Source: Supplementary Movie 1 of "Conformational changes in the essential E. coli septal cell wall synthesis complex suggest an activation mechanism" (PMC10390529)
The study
The authors combine structure prediction, molecular dynamics simulation, mutagenesis and single-molecule imaging to study the division proteins FtsW and FtsI, which build septal cell wall, and their regulators FtsQ, FtsL, FtsB and FtsN.

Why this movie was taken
It is an example of the single-molecule tracking of FtsB in living E. coli. The cells express a Halo-FtsB fusion, sparsely labelled with the dye JF646 so that individual molecules can be seen. They lie on an agarose pad in minimal medium (M9- glucose), and no drug treatment is stated for this movie. Single panel, epifluorescence, greyscale: bright signal is JF646 fluorescence. The yellow outline is not explained, but probably marks the cell. The tracking used 500 ms exposures at one frame per second; the printed clock runs from 0 to 60 s. Scale bar (yellow) 0.5 µm.

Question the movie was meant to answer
Where is the labelled FtsB signal in the cell, and does its position change over time?

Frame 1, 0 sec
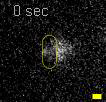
FtsB is a small protein that crosses the inner membrane once and pairs through its periplasmic coiled coil with FtsL; with FtsQ they form the FtsQLB complex. At the division site, FtsQLB binds FtsW, which polymerises glycan strands, and FtsI, which crosslinks them, and together with FtsN it controls when this pair builds septal wall. In earlier E. coli work, FtsW and FtsI molecules moved around the septum in two ways: at tens of nanometres per second, carried by treadmilling FtsZ while inactive, or at roughly 8 nm/s while making wall. Tracking sparse Halo-FtsB asks whether FtsB stays put, diffuses or moves directionally, and so which state its complex may be in. Over 60 s, the slow mode would cover about half a micrometre.

The outlined cell is short, roughly 1.8 by 0.8 µm by the scale bar, and shows no obvious constriction. FtsB signal inside it is weak and spread around the middle, with no clear single spot. The brighter, grainy haze lies just beyond one long side, perhaps from a neighbouring cell, an offset outline or out-of-focus light. Molecules diffusing in the membrane would also blur during a 500 ms exposure, so this frame alone cannot establish septal binding or movement.

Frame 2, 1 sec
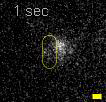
Any FtsB behind the bright haze beside the cell is probably diffusing in the inner membrane rather than travelling with the septal machinery. In one second the haze gathers next to one shoulder of the outlined cell and fades farther down that flank, so its brightest part shifts by very roughly 0.2–0.35 µm. FtsZ-driven motion would cover only a few hundredths of a micrometre in that time, and the slow synthesis-linked mode about 8 nm. A freely diffusing membrane protein could cover this distance, but so could one molecule going dark as another appears, and two frames cannot separate these. The haze still lies outside the outline, so its cell of origin is uncertain.

Inside the outline, FtsB signal remains weak around midcell. Small bright grains now sit near both side walls there, where a ring would be seen edge-on, but they are much smaller than the blur of a single JF646 molecule (about 0.25–0.3 µm), so they are probably noise. Septal binding is still not shown.

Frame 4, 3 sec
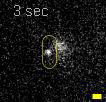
An FtsB molecule has probably become held at the division site. A compact spot about 0.3 µm wide, the size expected for one JF646 molecule, now stands out almost exactly halfway along the outlined cell, slightly to one side of its long axis. FtsB moving freely in the membrane would smear over a 500 ms exposure, so a sharp spot suggests confinement, plausibly in FtsQLB bound to FtsW and FtsI. A weaker patch appeared at the same level at 2 s, nearer the side wall, so the grain I dismissed there at 1 s may have been its faint beginning. The spot could mark a diffusing molecule being captured, or a bound one whose dye left a dark state. The roughly 0.1 µm sideways offset since 2 s is too uncertain to give a speed.

The haze beside the cell's shoulder stays in place from 1 to 3 s, which weakens my free-diffusion reading; confined molecules or an out-of-focus source in a neighbouring cell now fit better.

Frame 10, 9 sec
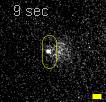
The FtsB molecule remains held at midcell for the whole interval, so it is bound to something rather than diffusing. One compact spot is present every second from 3 to 9 s and stays within about 0.05 µm, whereas an FtsB free in the membrane would typically wander several tenths of a micrometre or more. Capture in a septal FtsQLB–FtsWI complex is the likely reason, though the movie does not label its partners.

Sustained transport by treadmilling FtsZ, at about 30 nm/s, would have carried it nearly 0.2 µm. Because the spot lies near the cell's long axis, such travel around the circumference should show as sideways motion, and none does. Slow, synthesis-linked movement would give only about 0.05 µm, so the molecule could be immobile or moving at that pace; a longer track is needed.

Beside the cell, the haze fluctuates but never resolves into a lasting spot, so out-of-focus or mobile molecules now fit better than the confined ones I suggested.

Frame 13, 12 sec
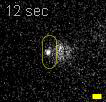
FtsB stays captured at midcell for a further three seconds, so the molecule has now been held for about 9 s with no sign of release back into the membrane or loss of its dye. Its spot stays compact and bright in every frame. It steps sideways by about 0.05 µm and then back by about 0.08 µm, which is probably localisation error or local jiggling within a tethered complex rather than transport.

By 12 s it sits roughly 0.05 µm farther along the cell's long axis, with almost no net sideways change. Movement around the septal circumference should be mainly sideways here, so this small offset is not evidence of a septal track. Continuous FtsZ-driven motion at about 30 nm/s since 3 s would have carried FtsB nearly 0.3 µm, so that state is now still less likely. Slow synthesis-linked motion predicts only about 0.07 µm, within the scatter, so a stationary complex and an active one remain indistinguishable.

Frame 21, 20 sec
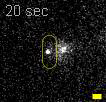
FtsB is still held at midcell, and its capture now lasts about 17 s, so its binding partner is long-lived on this timescale. From 12 to 20 s its spot stays compact and shifts sideways by only about 0.03 µm, within the scatter. FtsZ-driven travel since 3 s would by now cover about 0.5 µm, and this is clearly absent. Continuous synthesis-linked motion predicts about 0.14 µm, more than the net sideways shift seen, so the evidence begins to favour a stationary complex. FtsB may be waiting in an immobile FtsQLB–FtsWI assembly, but pauses or a short slow run cannot be excluded.

Outside the outlined cell, the haze condenses at 19–20 s into a bright, broader patch about 0.3 µm beyond the wall. It shifts roughly 0.15 µm between those frames, too far for either directed mode. FtsB slowing in a neighbouring cell is possible, as is a molecule coming nearer focus; two frames do not establish binding.

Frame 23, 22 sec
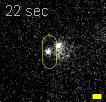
A second FtsB molecule is probably wandering through membrane beside the cell while the first stays held at midcell, so a bound and a mobile molecule may now be visible together. The patch outside the outline tightens to about 0.35 µm, moves roughly 0.1 µm toward the cell by 21 s, then about 0.25 µm diagonally to the side wall by 22 s. Such large, uneven steps exceed both FtsZ-driven and synthesis-linked motion and fit slow or intermittently hindered diffusion, which weakens the binding I suggested at 20 s. One dye going dark as another lights up nearby could mimic the last step. The patch ends about 0.3 µm poleward of the midcell spot, touching the outline, so it could belong to a neighbour or, if the outline is slightly offset, to this cell.

The midcell FtsB moves no more than about 0.02 µm and looks slightly more ragged at 22 s, within frame-to-frame noise. About 19 s of capture further favours a stationary complex.

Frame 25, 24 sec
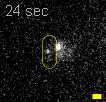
The midcell FtsB is still held, but its signal falls sharply by 24 s, perhaps the first hint that this track is ending. The spot is bright at 23 s, then shrinks and dims at 24 s without moving more than about 0.03 µm. Fading in place fits a change in the dye better than FtsB being carried away: JF646 may have gone dark partway through the 500 ms exposure, or one of two co-bound labelled molecules may have bleached. Release during the exposure could look the same, so this one dim frame does not measure unbinding.

The second probable FtsB molecule has slowed beside the wall. Its bright patch shifts only about 0.03–0.04 µm per second, toward the level of midcell, after much larger steps before 22 s. This weakens my picture of continuous wandering and suggests temporary confinement. Its drift runs along the cell rather than around it, so it does not indicate FtsZ-driven septal transport, and its cell of origin remains unclear.

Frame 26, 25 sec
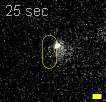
The midcell FtsB signal is lost here, after about 21 s at one place. Its spot, already dim at 24 s, is gone at 25 s, leaving only noise-sized grains and no compact spot elsewhere around midcell. A single JF646 going dark, for good or briefly, partway through the 24 s exposure would explain both frames. Unbinding is also possible, because freed FtsB would blur into the background, so 21 s is not a measured binding lifetime. Over that time synthesis-linked motion would have covered about 0.17 µm, against the roughly 0.05 µm of scatter seen and no net advance, so a stationary complex remains the best reading for this stretch.

The other probable FtsB molecule was already visible alongside the first, so it is not the one lost. Its bright patch shifts about 0.1 µm poleward and inward and now straddles the outline, reversing the slow drift toward midcell I described. That fits hindered diffusion near the cell edge better than directed transport, and makes this cell a somewhat likelier host.

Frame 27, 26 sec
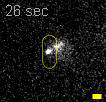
FtsB again occupies the midcell site after one dark second, so the simplest reading is that the first molecule stayed at the septum and its JF646 briefly blinked off. A bright, compact spot, about 0.3 µm wide, is back halfway along the cell and close to its long axis, within about 0.06 µm of its earlier place and, if anything, nearer the axis. A fresh FtsB binding at or beside the same septal site would look alike. So would capture of the second molecule, since its patch dims just as midcell brightens; that would need a jump of nearly 0.6 µm, feasible by diffusion but not by either directed mode.

Signal from the second probable FtsB has not vanished, however. It weakens and spreads over roughly 0.5 µm across the outline, as expected if the molecule moved during the 500 ms exposure, which supports hindered diffusion. Two dim molecules could also produce this smear, and its cell of origin stays uncertain.

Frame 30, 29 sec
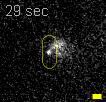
FtsB stays at midcell after its one-second disappearance, but it is no longer quite where it was before. Its spot is present every second from 26 to 29 s, and by 29 s it lies about 0.05–0.07 µm nearer the side wall beside the haze than at 20–24 s, more than the roughly 0.02 µm scatter of that earlier hold. Synthesis-linked motion would give about 0.04–0.05 µm in the five seconds since 24 s, and FtsZ-driven travel about 0.15 µm, so slow directed movement may have begun and the stationary reading holds only up to 24 s. A blink followed by a small hop, or another FtsB caught at a neighbouring septal site during the dark second, would look alike. The spot is smaller and dimmer at 29 s, as it was before the last dark second, but one frame does not show release.

Beside the wall, the second FtsB signal fades at 27 s, gathers just inside the outline at 28 s and spreads outward again at 29 s. This fits hindered diffusion or several molecules. Its recovery while midcell stays occupied makes my earlier alternative, that this molecule had jumped to midcell, less likely.

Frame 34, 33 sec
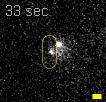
FtsB at midcell is moving around the septum, or has been replaced by a molecule beside it. Its spot creeps sideways by about 0.04 µm from 29 to 32 s, then shifts another 0.10 µm by 33 s, always toward the side wall nearer the haze and with almost no change along the cell. Together with the smaller offset already present at 29 s, this makes about 0.11 µm from 24 to 32 s, or roughly 14 nm/s, between the synthesis-linked and FtsZ-driven speeds and nearer the slow one. The last step is different: 0.10 µm in one second is about three times what FtsZ-driven travel gives, so a hop to a nearby septal site or a replacement molecule explains it better than steady transport. The spot is about as bright as at 32 s but broader and ragged, so part of the step could be poor localisation.

The second FtsB signal stays diffuse through 32 s, then condenses at 33 s into a bright patch about 0.35 µm wide, straddling the outline nearer the pole. Brief confinement, return to focus or a newly lit dye could explain it; one frame does not show binding.

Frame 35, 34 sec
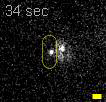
FtsB at midcell is still held, now at the position it reached a second ago, so its sideways shift looks real. Its spot is compact and bright and lies within about 0.02 µm of the 33 s position, which weakens the poor-localisation explanation I offered for that broad, ragged frame. It has not gone back, but it has not gone further either. A short hop followed by recapture, or a replacement molecule at a nearby septal site, therefore becomes somewhat more likely. Steady FtsZ-driven travel is not excluded, since one second at that speed would add only about 0.03 µm, close to the localisation scatter.

The second FtsB signal shifts by nearly 0.3 µm, outward and toward the level of midcell, and now lies about 0.25 µm beyond the outline. This argues against lasting confinement at 33 s and fits diffusion, or one dye replacing another. It also weakens my earlier suggestion that this cell is the likelier host; a neighbouring cell fits at least as well.

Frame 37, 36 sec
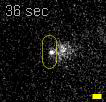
FtsB is still held at midcell and has stopped advancing, so the sideways shift up to 33 s now looks more like a short hop and recapture than the start of sustained transport. Its spot moves about 0.04 µm toward the same side wall at 35 s, then slips back slightly by 36 s. The net shift is about 0.02 µm in two seconds, within the localisation scatter, whereas FtsZ-driven travel would add about 0.06 µm. My suggestion at 33 s that FtsB was starting to move around the septum is therefore weakened, although a brief ride on FtsZ that ended, or a replacement molecule nearby, remains possible. Synthesis-linked motion would add less than 0.02 µm and cannot be tested here. The spot's sideways broadening at 36 s could be local movement or noise.

Outside the outline, the second FtsB signal disperses at 35 s and partly regathers at 36 s near its 34 s position, still dim and grainy. Mobile or out-of-focus molecules fit better than stable binding.

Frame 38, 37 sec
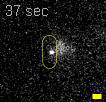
FtsB is still held at midcell, at the site it reached by about 33 s. Its spot is bright and compact and has moved less than about 0.02 µm since 36 s. The sideways broadening I mentioned then was therefore probably noise, because no displacement has followed it. Since 33 s, steady FtsZ-driven travel would have added about 0.12 µm, several times the net shift seen, so a short hop followed by recapture, or replacement by another molecule at a nearby septal site, fits better than continuing transport. Synthesis-linked motion would add only about 0.03 µm in those four seconds, so the movie cannot yet tell whether this FtsB sits in an idle or a slowly moving complex.

Beside the cell, the second FtsB signal loses the patch that had partly regathered at 36 s and spreads as a dim haze along the flank toward the shoulder. Mobile or out-of-focus molecules remain the best explanation, though a dye going dark could also have removed the patch.

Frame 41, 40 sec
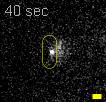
FtsB remains held at midcell, at the site it reached by about 33 s, so the hold after its shift has now lasted about 7 s. Its spot is bright and compact in every frame from 37 to 40 s and shifts by no more than about 0.03 µm, whereas FtsZ-driven travel since 33 s would have covered about 0.2 µm. Synthesis-linked motion would add about 0.06 µm, only just beyond the scatter, so a stationary complex is favoured but a slowly moving one is not excluded. Averaged from 3 s, the sideways shift is about 5–6 nm/s, but that average misleads: FtsB did not advance up to 24 s, moved about 0.2 µm toward the wall beside the haze between 24 and 33 s, about half of it in the last second, and has held since. Replacement by another FtsB could also give this pattern.

Beside the cell, the second FtsB signal breaks into grains at 38 s, then spreads along the flank by 40 s. No patch persists, again fitting mobile or out-of-focus molecules.

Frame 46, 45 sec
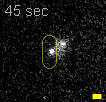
FtsB stays held at midcell, so its hold at the post-hop site now lasts about 12 s, or about 42 s in all if one molecule accounts for the whole track. Its spot is present every second from 40 to 45 s, with no sideways advance beyond about 0.02 µm; a drift of about 0.04 µm along the cell is within earlier scatter and not around the septum. Since 33 s, FtsZ-driven travel would have covered about 0.36 µm and synthesis-linked motion about 0.1 µm, so a stationary complex is now better supported, although pauses in an active one remain possible.

Beside the cell, FtsB signal stays diffuse to 44 s, then a bright patch about 0.35 µm wide appears at 45 s, roughly 0.3 µm beyond the outline near the shoulder. A mobile FtsB briefly slowing, a newly lit dye or a return to focus could each do this. Its distance from the wall fits a neighbouring cell, unless the outline is offset; one frame does not show binding.

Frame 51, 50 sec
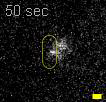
FtsB remains held at midcell, now about 17 s after its shift and 47 s overall if one molecule accounts for the track, but its signal weakens at the end. The spot is compact and bright to 48 s, dims slightly at 49 s and becomes a weaker, ragged sideways streak at 50 s. Its centre sits on average 0.03–0.04 µm nearer the side wall from 46 to 50 s than during the hold from 33 s, more than that hold's scatter, though it returns to the old place at 48 s and the last frames are blurred. A small further advance is therefore possible but not secure. Synthesis-linked motion since 33 s would have added about 0.14 µm, so a mostly stationary complex stays favoured for this stretch. JF646 going dark mid-exposure, local movement or release could each explain the dimming, and similar dim frames earlier recovered.

Near the shoulder, the second FtsB signal is bright at 45, 47 and 49 s, each time within about 0.1 µm, and diffuse in between. This recurrence suggests one loosely confined molecule blinking or leaving focus, probably in a neighbouring cell, and weakens my free-wandering reading for these seconds.

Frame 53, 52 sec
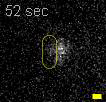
The midcell FtsB probably goes dark or leaves its site here, after a track of about 48 s if one molecule explains it. Its signal is already weak and broken up at 51 s, still at the same place, and by 52 s only faint grains remain. A single JF646 bleaching should switch off in one step, whereas this signal declined over several frames from 49 s. Blinking within exposures, loosening of the molecule from its complex or a shift out of focus could explain that. The spot faded just as completely at 25 s and returned, so one dark frame proves neither bleaching nor release. Before fading it had shifted about 0.2–0.25 µm around the septum in all, mostly between 24 and 33 s and with long holds on either side, so capture with a brief spell of movement fits better than an immobile complex throughout.

The second FtsB signal spreads along the flank at 51 s, then brightens about 0.25 µm outside the outline, nearly level with midcell. This shift of roughly 0.25 µm weakens the loose confinement near the shoulder I suggested at 50 s. The signal was already visible beside the midcell spot, so it need not be that molecule escaping.

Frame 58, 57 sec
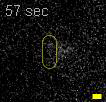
FtsB at midcell is no longer detectably held. Only faint grains remain there from 52 to 57 s, and no compact spot reappears elsewhere in the outlined cell. This absence far outlasts the one-second blink at 25 s, so the track has probably ended, at about 48 s if one molecule explains it. Permanent bleaching of JF646 and release of FtsB into the membrane, where it would blur, both fit. The track length is therefore not a binding lifetime.

Beside the cell, the second FtsB signal is broad and bright at 53 s, then condenses at 54–55 s into a patch about 0.4 µm beyond the outline, moving less than 0.1 µm between those frames. This suggests brief slowing, probably in a neighbouring cell, but two frames do not show binding. Patch and haze then fade together by 57 s to roughly a third of their earlier strength. Much of the haze therefore probably came from the same one or few labelled molecules, now bleached, dark or out of focus; what remains may be other molecules or steady background light.

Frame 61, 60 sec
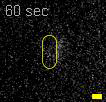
FtsB does not visibly return to midcell, so the labelled molecule has stayed undetectable for about 8 s and the end of its track is now well supported. Only scattered grains, too small and short-lived to be a held JF646 molecule, appear inside the cell through 60 s. Bleaching and release still cannot be told apart.

Beside the cell, the weak remaining signal stays at about a third of its earlier strength from 57 to 60 s and forms no compact patch. Mobile or out-of-focus FtsB could explain it, as could a steady background.

Over the minute, FtsB was seen at midcell for about 48 s, if one molecule explains the track. It held until 24 s, moved about 0.2 µm around the septum by 33 s, about half of that in a single second, and then largely held again. That fits capture in a septal complex that alternates between holding and moving, though replacement by neighbouring molecules could mimic the steps. The movie labels no partners and cannot show whether the complex was making wall.

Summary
FtsB crosses the inner membrane and joins FtsQ and FtsL. With FtsN, they regulate when FtsW polymerises septal glycan and FtsI crosslinks it. In earlier work, synthase molecules rode treadmilling FtsZ at about 30 nm/s while inactive, or moved at about 9 nm/s while making wall (PMC9525312).

Here, a compact FtsB spot formed at midcell by 3 s and was seen until about 50–51 s, apart from one dark second at 25 s. It held its place to 24 s, with sideways scatter of about 0.02–0.03 µm and no net advance. From 24 to 32 s it shifted about 0.11 µm across the cell, roughly 14 nm/s, then another 0.10 µm in the single second to 33 s. It held again to 45 s and ended perhaps 0.03–0.05 µm farther on. From 20 to 40 s this averages about 11 nm/s, but a steady glide describes the whole track much less well than holds separated by shifts. A second, probably FtsB, signal beside the cell was mobile or out of focus. The midcell spot was gone by 52 s, through bleaching, blinking or release.

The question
The movie answers this partly. The clearest FtsB signal sits halfway along the outlined cell, where a division site would be, as the frames at 20, 29 and 40 s show. Its position does change: it passes from one side of the long axis to the other, about 0.2 µm between 24 and 33 s, while staying at nearly the same level, as expected for movement around the circumference. FtsB is therefore held there and displaced sideways, rather than roaming the membrane. The movie cannot settle whether this was slow directed travel ending in a hop, two hops, or replacement by another molecule. It labels neither partners nor new wall, so activity is unknown. At 0 and 60 s no midcell spot is present.

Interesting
1. FtsB's sideways movement is uneven: a hold of about 21 s, a slow shift, a fast step, then a hold of at least 12 s. Its complex could switch between paused, wall-making and FtsZ-carried states; septal FtsN likewise alternates between stationary spells and slow runs (PMC9525312). The last step, 0.10 µm in one second, is too fast for either directed mode. In the companion movie of the same fusion, the midcell spot crosses more gradually, over tens of seconds. Confidence is low to moderate for one track. Segmenting many tracks in cells with slowed FtsZ treadmilling or blocked cell wall synthesis would test this.

2. FtsB vanishes at 25 s, returns within about 0.06 µm of the same place, and begins its displacement around then. This could be JF646 blinking during movement, or exchange of molecules between nearby septal sites. Blinking is likelier at 25 s, but exchange is open. Immobilised Halo-JF646 would give blink rates, two-colour Halo labelling would reveal exchange, and varying the frame interval would separate bleaching from unbinding.

3. Signal beside the cell alternates between haze and short-lived patches, and falls to about a third by 57 s. It may be FtsB diffusing in a neighbour with brief captures, but I am unsure of its cell or focus. Aligned brightfield images and faster tracking would tell.

